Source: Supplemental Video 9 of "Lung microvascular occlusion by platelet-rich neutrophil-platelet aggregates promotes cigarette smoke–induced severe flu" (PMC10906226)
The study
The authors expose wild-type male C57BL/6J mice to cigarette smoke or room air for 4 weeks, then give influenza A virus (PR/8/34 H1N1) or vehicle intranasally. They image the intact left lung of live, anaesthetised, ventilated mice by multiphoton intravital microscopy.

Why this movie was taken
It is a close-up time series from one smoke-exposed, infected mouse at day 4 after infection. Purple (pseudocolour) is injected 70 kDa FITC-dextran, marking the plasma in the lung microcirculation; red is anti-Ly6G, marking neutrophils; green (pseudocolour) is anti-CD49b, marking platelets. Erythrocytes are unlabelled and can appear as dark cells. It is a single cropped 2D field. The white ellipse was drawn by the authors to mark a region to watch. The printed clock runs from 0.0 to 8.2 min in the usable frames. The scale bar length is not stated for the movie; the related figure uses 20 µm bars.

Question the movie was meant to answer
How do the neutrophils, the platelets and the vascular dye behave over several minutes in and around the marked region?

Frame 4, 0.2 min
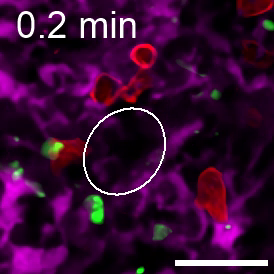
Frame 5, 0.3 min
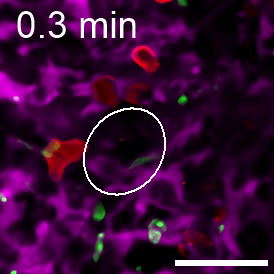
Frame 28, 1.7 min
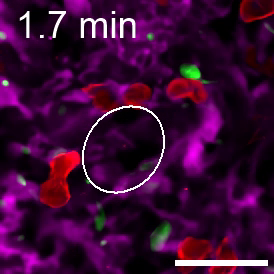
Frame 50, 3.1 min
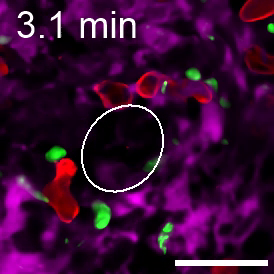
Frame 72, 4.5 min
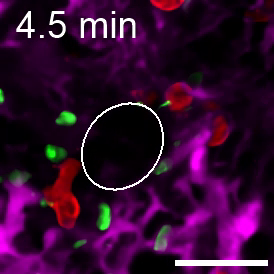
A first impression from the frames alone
Vessels flood with plasma just as neutrophils clear the lower-right exit. Seen: large neutrophils occupy the lower-right edge at 1.7 min, shrink to one cell there at 1.8 to 2.1 min, and are almost out of the field by 2.3 to 2.5 min. Dextran in the vessels just above rises from thin outlines at 1.8 to 2.1 min to broad filled segments from 2.3 min, and the marked region starts to fade over the same period. Inference: removing a cell plug may reopen a path that draws plasma from its neighbours. The order in time fits, but there is one event and flow direction is unknown.

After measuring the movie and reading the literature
Dye switches between lung vessels as neutrophil leaves
In one smoke-exposed, flu-infected mouse lung, plasma dye switched abruptly between neighbouring small vessels, once in the same few seconds that a neutrophil mostly left the view, but an earlier switch came while that cell was still there, so whether its leaving caused the filling is untested.

What cannot be tested comes first. The movie is one plane, without flow direction or red-cell speed, so cause and vessel connection are open. The test that could be run, whether neutrophil exits predict nearby filling, does not support a rule: 1 of 33 scored exits in four movies passed the 99th null percentile, 5 of 33 the 95th, and 5 of 33 lay below the 5th.

The lower-right vessels do fill with plasma dye, but in two steps. A left patch fills at frames 36-37 in every focal phase. This is the flood in the flagged window. It comes 19-30 s after neutrophil N2 was last seen and while N1 is still at the edge, so 'just as neutrophils clear' is wrong there.

The closer match is at frames 52-53. N1's red falls from 204 to 12 pixels, and the broad vessel above goes 64, 71, 104 and stays about doubled in all four phases. The rise is +40 around the exit against a 99th percentile of 17.9, and is mostly within 50 px. At the same time the left patch empties. This looks like switching among neighbours rather than a general flood.

Several measurements weaken N1 as the trigger. Its red partly returns at frames 55 and 59. The bright stalk above changes one frame before each filling (34-35, then 51-52), though one-frame orders mix with focal phase. Upper-right neutrophils shift at 17 and 52. Dye also rises strongly in the far-left corner away from scored exits. The ellipse fades smoothly, so its loss is not tied to either step.

Optics are only partly excluded. Focus cycles every four frames, yet every phase steps, and the left of the field shows no matching break. A local tilt or airspace movement on the right remains possible.

I judge local switching of filling about 65% likely, and N1's release as trigger of the second step about 30%.

The source text describes only aggregate formation and dye loss in the ellipse. Figure 4A shows the lower right dim at 2 min and bright at 5 min without comment. That removing neutrophils restores capillary flow is known in brain. What is left is one natural event in one lung field, unreplicated. Volumetric imaging with red-cell speed across many departures would decide it.

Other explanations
R1, another trigger for the switching (about 35%): an upstream change, perhaps the upper-right aggregate rearranging, switches the stalk, then the lower segments, and may carry N1 out. For: stalk leads by one frame at 35/36 and 52/53; upper-right neutrophils shift at 17 and 52. Against: no clear upper-right exit or arrival at 36; one-frame leads may be focal phase; connection of stalk to the lower vessels is only apparent.
R2, local focal-plane or tissue shift on the right (about 25%): hides a cell and reveals a vessel together. For: several structures switch at 17, 36 and 53; stalk looks alike in 17-34 and after 52; N1's red reappears in one focal phase; single plane. Against: lower-left and left-middle areas show no matching break at 53 (similarity about 0.95 and 0.82-0.87), and all four focal phases step. A tilt or local airspace movement is not excluded.
R3, independent changes that happen to coincide (about 10%): segments also fill elsewhere with no exit.
R4, bleaching, saturation, repeated frames: not supported. Whole-field dextran is nearly flat, 3-5% of the filled vessel exceeds 245, consecutive frames always differ (minimum mean difference 7.2).

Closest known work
Nearest outside paper opened: PMC8754422 (passages), a review of capillary stalling in Alzheimer's mouse brain: anti-Ly6G almost immediately lowers the number of stalled capillaries. Same: removing neutrophils restores capillary flow. Differs: brain, antibody treatment, no single cell followed. Left as new: only one natural, minute-scale refilling near one departing neutrophil in lung, with a neighbour emptying, cause unproved. 
PMC10906226 (opened, source): same field, dye loss, not refilling. PMC9204343 (passages): recanalisation of brain capillaries plugged by microspheres; artificial plugs, slow readout. Not opened, search abstracts only: PMC11710454, PMC7303150, neutrophil-stalled brain capillaries; PMC10495839, PMC12340613, brief stalls; PMC5234697, red cells in model alveolar networks. A lung sepsis paper recalled from memory was not returned by search, so was not compared.

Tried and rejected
Ordinary focus cycling as sole cause: rejected by steps in all four phases. Whole-field plane jump: no matching break on the left. Tile exit test: missed the frame-52 edge exit, so its null was discarded; the blob test finds it. Drift correction in checks followed the drawn ellipse (8 px over the movie), which is not shown to follow the tissue; this adds about 0.5 px per 8 frames, too little for a step, and uncorrected checks agree. Entry control: 2 of 29 entries above the 95th percentile (one each in Videos 7 and 15), opposite to a plug rule; 0 of 12 in this movie. Largest-rise search: the frame-53 site was not in the top 14; those sites lie at the left corner, where edge padding inflates values. Correction to my first draft: Video 7 has 7 scored exits, not 9; the figure files are labelled correctly.

